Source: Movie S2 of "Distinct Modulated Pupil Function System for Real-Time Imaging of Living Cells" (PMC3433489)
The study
The authors build a microscope add-on (DiMPS) that uses liquid-crystal mirror arrays in the detection path to change the pupil function, and therefore the point spread function (PSF) of the image. They test what different pupil masks do to images of beads, fixed cells and living cells.

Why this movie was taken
It is a live-cell test of a mask intended to stretch the PSF along the optical axis, that is, to increase focal depth. A companion movie (Movie S1) shows the same marker with a conventional fluorescence microscope. The sample is a living KPL4 cell (human breast cancer line) overexpressing EB1 fused to GFP; EB1 binds the plus ends of polymerizing microtubules. No drug treatment is mentioned. Single greyscale fluorescence panel, GFP signal bright. Exposure 998 ms, 1.0 frame per second, 51 frames; playback is 15 times real time. Pixel size 43.2 nm, so the 512 × 512 field is about 22 µm wide. No clock or scale bar is printed in the frames shown.

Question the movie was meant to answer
How does EB1-GFP appear and behave over time in a living cell when imaged with the extended PSF?

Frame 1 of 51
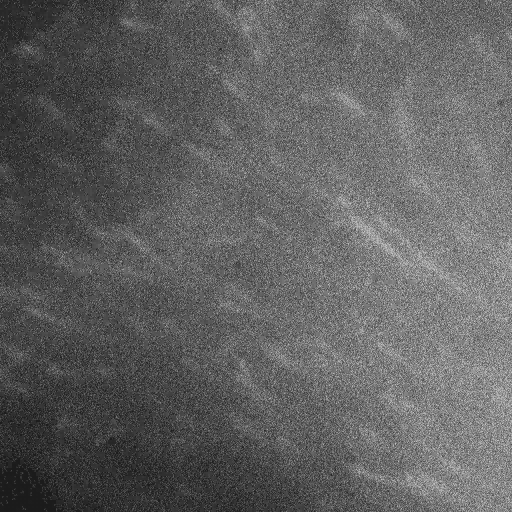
The system is the growing microtubule array of a living KPL4 cell, reported by EB1-GFP. From other work, EB1 recognises the nucleotide state of freshly added tubulin: its molecules bind and leave within about a second or less, and their sites vanish as the lattice matures behind the tip. Each growing plus end therefore carries a comet, brightest near the tip and fading rearward, which is lost when growth stops. The movie asks whether these comets can be followed through more of the cell's depth with the extended PSF.

Many microtubules already appear to be growing: short EB1 streaks, roughly 1–2 µm long, are scattered through the cytoplasm. Most share one diagonal axis, suggesting a roughly parallel array between the thick, bright interior and the thinner periphery near the dark, probably cell-free corner. One frame cannot show their direction of travel. The diffuse haze is probably unbound EB1-GFP, abundant through overexpression, plus out-of-focus signal that lowers comet contrast. One line extends about 7 µm, too long for a typical single comet; it may be EB1 along a microtubule lattice or bundle, as happens at high expression, or several comets on a shared track. Motion should separate these.

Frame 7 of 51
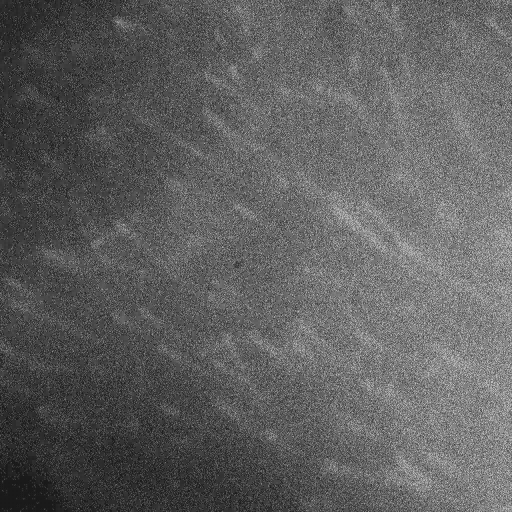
The microtubules are growing outward: EB1 comets move along their own long axes from the thick interior toward the thinner side of the cell, so their plus ends predominantly face the periphery. The clearest comets advance about 0.6–0.9 µm in 6 s, or roughly 0.1–0.15 µm/s, while many others move half as far or less. This is slow: in HT-1080 cells, plus ends average about 0.33 µm/s (PMC8606533). Low temperature or a sluggish array could explain it, but the movie reports neither. The steady travel still fits tubulin addition, with EB1 rebinding each newly formed cap, rather than EB1 being carried as fixed cargo. At this pace a 1–2 µm streak spans about 10 s of growth, so either the sites mature slowly or EB1 also binds some older lattice.

Growth is not uniform: one comet near the thin margin barely advances, perhaps because its tip meets the cell edge, while another in the interior spreads and dims, through slowing or a change in depth.

The long line now resolves into at least two offset parallel tracks, with its brightest stretch shifted outward. That favours several comets on neighbouring microtubules, although weak lattice binding along a bundle could still contribute.

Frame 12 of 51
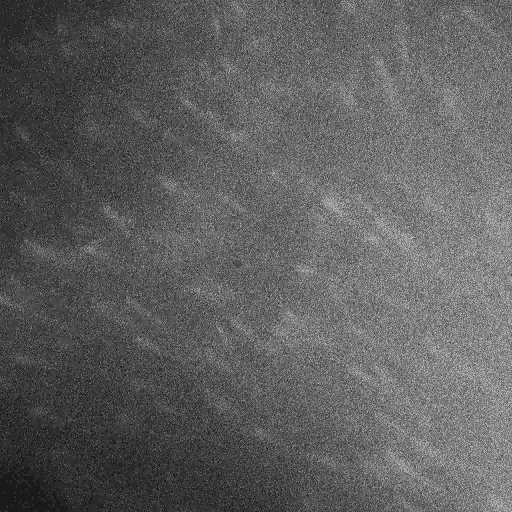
Most microtubules keep growing toward the thin margin, but individual plus ends are now diverging. A few EB1 comets in the lower and outer cytoplasm advance about 0.8 µm in 5 s (roughly 0.16 µm/s), while most others cover only 0.2–0.6 µm, so tubulin addition continues at very different rates within the same array.

The comet near the upper margin stays almost in place and dims to about half, though it remains visible. Its microtubule has probably slowed or paused, perhaps against the cell edge: as its cap matures, EB1 sites vanish faster than they are replaced. Shrinkage cannot be confirmed, because EB1 leaves depolymerizing ends.

On the long paired track, the outer head advances about 0.6 µm (0.11–0.13 µm/s) while the signal behind it weakens, leaving a shorter, brighter tip. A growing plus end shedding its older rearward EB1 sites would look like this. The neighbouring track's bright stretch also appears to shift outward, supporting independently growing microtubules, though some lattice binding remains possible.

In the interior, a compact EB1 spot brightens with little sideways movement. It may be a tip growing steeply through depth or one resuming growth.

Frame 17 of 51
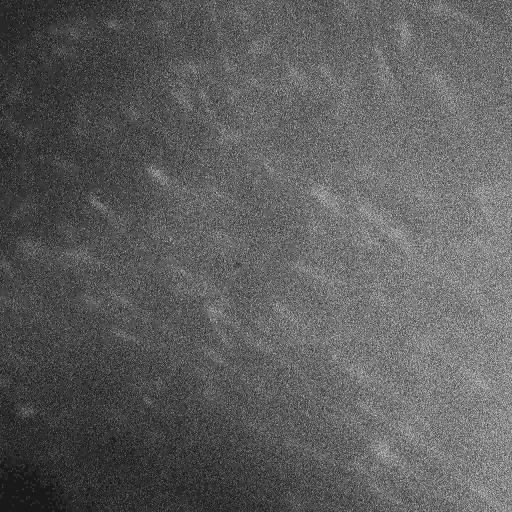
The microtubule array keeps its outward polarity, while individual plus ends stay out of step. Two neighbouring EB1 comets in the outer cytoplasm advance about 0.5–0.7 µm in 5 s (roughly 0.1–0.14 µm/s) and brighten, holding compact heads, so their tips are still adding tubulin fast enough to renew the EB1-binding cap.

The outer head on the long paired track moves on at nearly its earlier pace, by about 0.6 µm, as expected of one plus end in sustained growth. The neighbouring bright stretch shifts outward too, which favours growing ends over static lattice binding, though its length leaves room for some of both.

Elsewhere growth falters. One tip farther out broadens and dims, as a slowing end losing its cap would, although drift through depth could look similar. The weak comet near the upper margin hardly moves but does not disappear, so its end may be paused while keeping some EB1 sites. A compact spot near the cell-free corner instead creeps outward by about 0.5 µm (0.1 µm/s) and brightens, so this tip is still renewing its cap close to the edge.

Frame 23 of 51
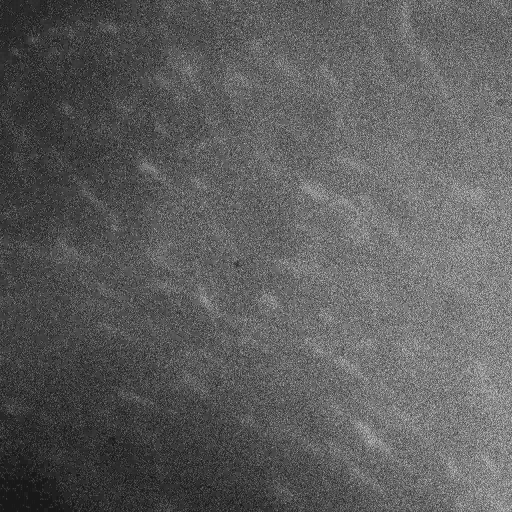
The outward-directed array is still being extended, but leading plus ends have slowed somewhat while others accelerate or appear. The outer head of the long paired track advances only about 0.5 µm in 6 s (0.08 µm/s), against 0.11–0.13 µm/s before, and the bright EB1 comet in the outer cytoplasm about 0.5–0.6 µm. Both keep their signal, so growth has probably slowed rather than stopped. The comet ahead of them thins into a faint line, as expected if its cap is being lost, although tilt or depth could contribute.

Deeper in the cell, a compact EB1 spot becomes a bright streak nearly 2 µm long and moves about 1 µm outward. Probably this tip was growing obliquely and turned into the image plane, or sped up and lengthened its cap.

On the paired track, the rear stretch dims while EB1 closer to the outer head persists, again favouring moving ends over stable lattice decoration. The spot by the cell-free corner fades but still creeps outward at about 0.1 µm/s, so it has not stalled at the edge.

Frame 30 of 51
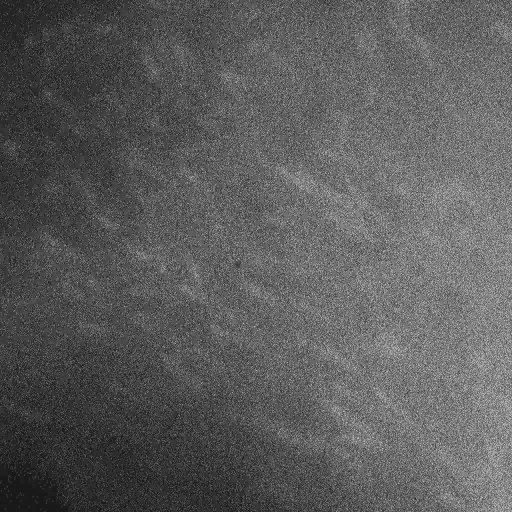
Tubulin addition is still extending the outward-facing array, while the growing ends change over. A compact EB1 spot in mid-cytoplasm lengthens into a streak and advances about 0.7–0.8 µm in 7 s (about 0.1 µm/s). Probably an obliquely growing plus end turned toward the image plane, though faster growth lengthening its cap would look similar.

The long streak in the upper interior is the outer head of the paired track, now followed continuously for 29 s. It moves outward about 0.7 µm (0.1 µm/s) with undiminished signal. EB1 travels with the head, as expected for rebinding at new caps rather than decorating fixed lattice.

Other tips fade. The bright comet in the outer cytoplasm creeps outward by about 0.6 µm, then broadens and loses much of its brightness in the last few seconds, without yet disappearing; the bright streak farther back holds its intensity for about 4 s before becoming diffuse. Both fit cap loss after slowing, but a change in depth remains possible.

Nearby, one streak resolves into two diverging comets, probably neighbouring microtubules that overlapped; a branch cannot be inferred.

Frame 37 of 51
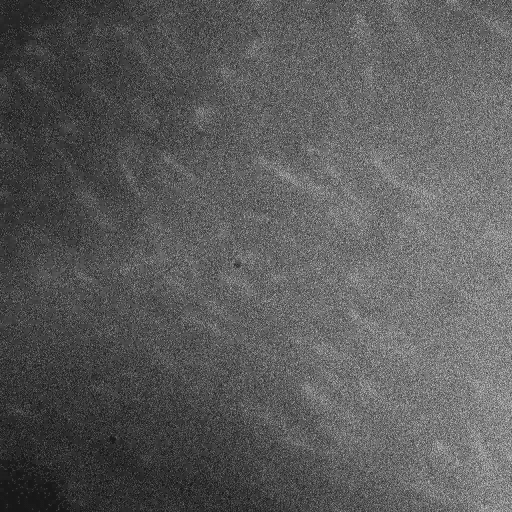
Plus ends keep turning over: the array still extends outward, but different microtubules now carry its growth. In the upper interior, diffuse EB1 resolves into a curved streak about 3 µm long, whose head moves outward at roughly 0.2 µm/s. Probably a bent microtubule is growing into better focus; its length could reflect a long cap, weak lattice binding or two tips in line.

Established tips grow at different rates. The long streak beside it advances steadily by only about 0.5–0.7 µm in 7 s (0.08–0.1 µm/s) and stays bright, so this long-lived plus end is still growing, though more slowly than at the start. A lower interior comet moves about 1.2 µm over the interval, one of the fastest here, and keeps its signal, so its cap is being renewed throughout.

The two diverging comets stay distinct for a few seconds, supporting separate microtubules, then fade, and the diffuse signal behind the long streak sinks into the haze. Cap loss or depth change fits both.

A compact EB1 spot appears in the outer cytoplasm and, once bright, shifts little, perhaps a tip growing steeply through depth or newly resuming growth.

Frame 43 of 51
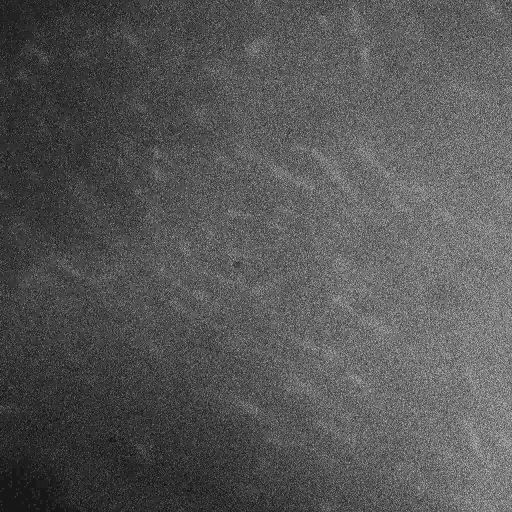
Growth continues outward, carried by tips that keep different paces. The lower interior EB1 comets advance about 0.5–0.7 µm in 6 s (roughly 0.1 µm/s), mostly in the first half of the interval, so these plus ends have slowed but not arrested. Farther toward the upper margin, a short, steeply angled comet moves about 0.7 µm and sharpens, showing that the array fans slightly rather than running strictly parallel.

Beside the long upper-interior streak, EB1 brightens along about 2 µm while its leading end barely advances in the last few seconds. That is more than a moving tip explains: probably the microtubule tilts into better focus, or overexpressed EB1 binds some lattice. The long streak itself slows to about 0.06 µm/s and loses roughly a third of its contrast, as expected if a slowing tip renews fewer EB1 sites, although a change in depth could add to it. The curved streak slows to about 0.1 µm/s.

Two compact spots in the outer cytoplasm stay in place; one fades after about 4 s, while the other persists. Steep growth within the extended focal depth could look stationary, but a paused end or EB1 aggregate remains possible.

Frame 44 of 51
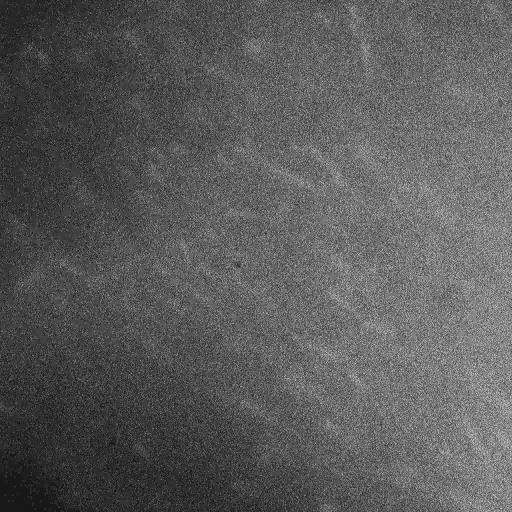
The growing array does not visibly change its course in this one second. At the earlier rates a plus end would add only about 0.05–0.15 µm, much less than a comet's length, so no speed change can be read from a single step. Most EB1 streaks, including the long upper-interior streak and those deeper in the cell, keep their place and orientation, and any outward shifts are barely above the noise. In HeLa cells, EB1-GFP at growing ends exchanges with a half-life of about 0.24 s (PMC4791250). The persistent comets therefore probably reflect binding sites that last while the molecules on them turn over.

Near the upper margin, the steeply angled comet lines up with a second EB1 streak farther out, so together they make an interrupted line about 3 µm long. The second streak was already there, and both had been moving outward. Probably two growing tips lie in line, though EB1 on lattice between them could add to the signal.

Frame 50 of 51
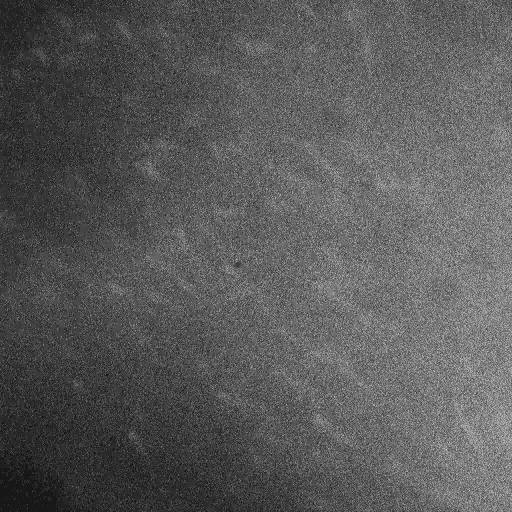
Plus ends keep extending outward, though slowly, with growth now carried mainly by tips in the lower and outer cytoplasm. One lower EB1 comet advances about 0.5 µm in 6 s (roughly 0.08 µm/s) and brightens. Another, near the cell-free corner, moves about 0.5–0.6 µm (0.09 µm/s) and lengthens into a sharp streak, so its microtubule is still adding tubulin. Toward the thin upper margin, several short EB1 streaks become clearer, suggesting that more growing tips lie in focus there.

The long upper-interior streak fades within a couple of seconds, ending the longest growth run that can be followed here, while its neighbour stays bright for most of the interval, then weakens with little net advance. Cap loss after slowing or a change in depth could explain both.

The two in-line streaks of the steep line near the upper margin creep outward by about 0.2–0.3 µm more and then nearly stop. Two tips that slow together fit this, perhaps with some EB1 on the lattice. A compact spot nearby stays almost fixed, which makes sustained steep growth less likely than a paused end or aggregate.

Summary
Microtubules in this KPL4 cell grow by adding tubulin at their plus ends. From other work, EB1 binds the young lattice there, exchanges within about a second, and loses its sites as the lattice matures, so a comet reports a growing end.

At 0 s (frame 1), EB1 streaks already lie along a shared diagonal axis. From 0 to 11 s (frames 1–12), they advance from the thick interior toward the thin margin. The clearest tips move at about 0.1–0.15 µm/s, while the array as a whole shifts at only about 0.05 µm/s. One comet near the margin stays almost in place and dims to about half. At 16–22 s, leading ends slow somewhat, while a deeper spot becomes a moving streak. From 22 to 42 s, some established comets fade and others appear, so different microtubules increasingly carry the outward growth. One plus end, the outer head of the paired track, can be followed for about 42 s over some 4 µm; it slows from about 0.13 to 0.06 µm/s, then fades by 45–47 s. At 42–49 s, lower and outer tips still advance at just under 0.1 µm/s. Shrinkage is not visible, because EB1 leaves depolymerizing ends.

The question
The movie answers the question partly. With this mask, EB1-GFP appears as compact spots and streaks, typically 1–2 µm long and sometimes longer, over a strong haze. The clearer ones move outward at about 0.1 µm/s, a few at 0.15–0.2 µm/s; many creep, pause, fade or appear. Frames 1–12 show directed movement best, frames 17–37 uneven growth and turnover, and frames 43–50 slower growth beside a stationary spot. The conventional companion movie, apparently of the same cell, shows roughly a third fewer streaks per frame at the same contrast threshold, slightly shorter, with similarly slow outward movement. More tips in focus would fit a longer focal depth, but neither movie holds depth information, and the mask also changes contrast. Haze and noise leave cap loss hard to distinguish from movement out of focus, and long caps from lattice binding or overlapping tips.

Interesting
1. Growth is slow for streaks this long. In HT-1080 cells, plus ends average about 0.33 µm/s and EB3 decoration decays in about 2 s (PMC8606533); at 0.1 µm/s that would leave a tail of only about 0.2 µm. Sites here may mature slowly, or overexpressed EB1 may bind older lattice; blur accounts for only part. I am confident of the slow speed, but not of its cause. Temperature control, endogenously tagged EB1 and tubulin co-imaging would test this.

2. Growing ends overwhelmingly face the thin margin, on nearly parallel tracks. The cell may maintain a polarized array, perhaps for directed transport or protrusion. I am confident of the local direction, but not of its function or of the whole-cell pattern. Whole-cell EB1 tracking with centrosome and leading-edge markers would test this.

3. A compact spot near the upper margin stays in place for more than 20 s, to frame 50, while streaks around it move. It could be a paused end, an aggregate or EB1 on a stable structure; I am moderately sure it is not a freely growing tip. Photobleaching recovery and tubulin co-imaging would separate these.

4. Comets lose contrast and outward movement weakens in the later half, but the number of detectable streaks falls only slightly and the haze by about 7%. Light damage could slow growth, but bleaching or focus drift could also lower contrast; confidence in a biological cause is low. Lower-dose imaging, dark intervals and z-stacks would test it.

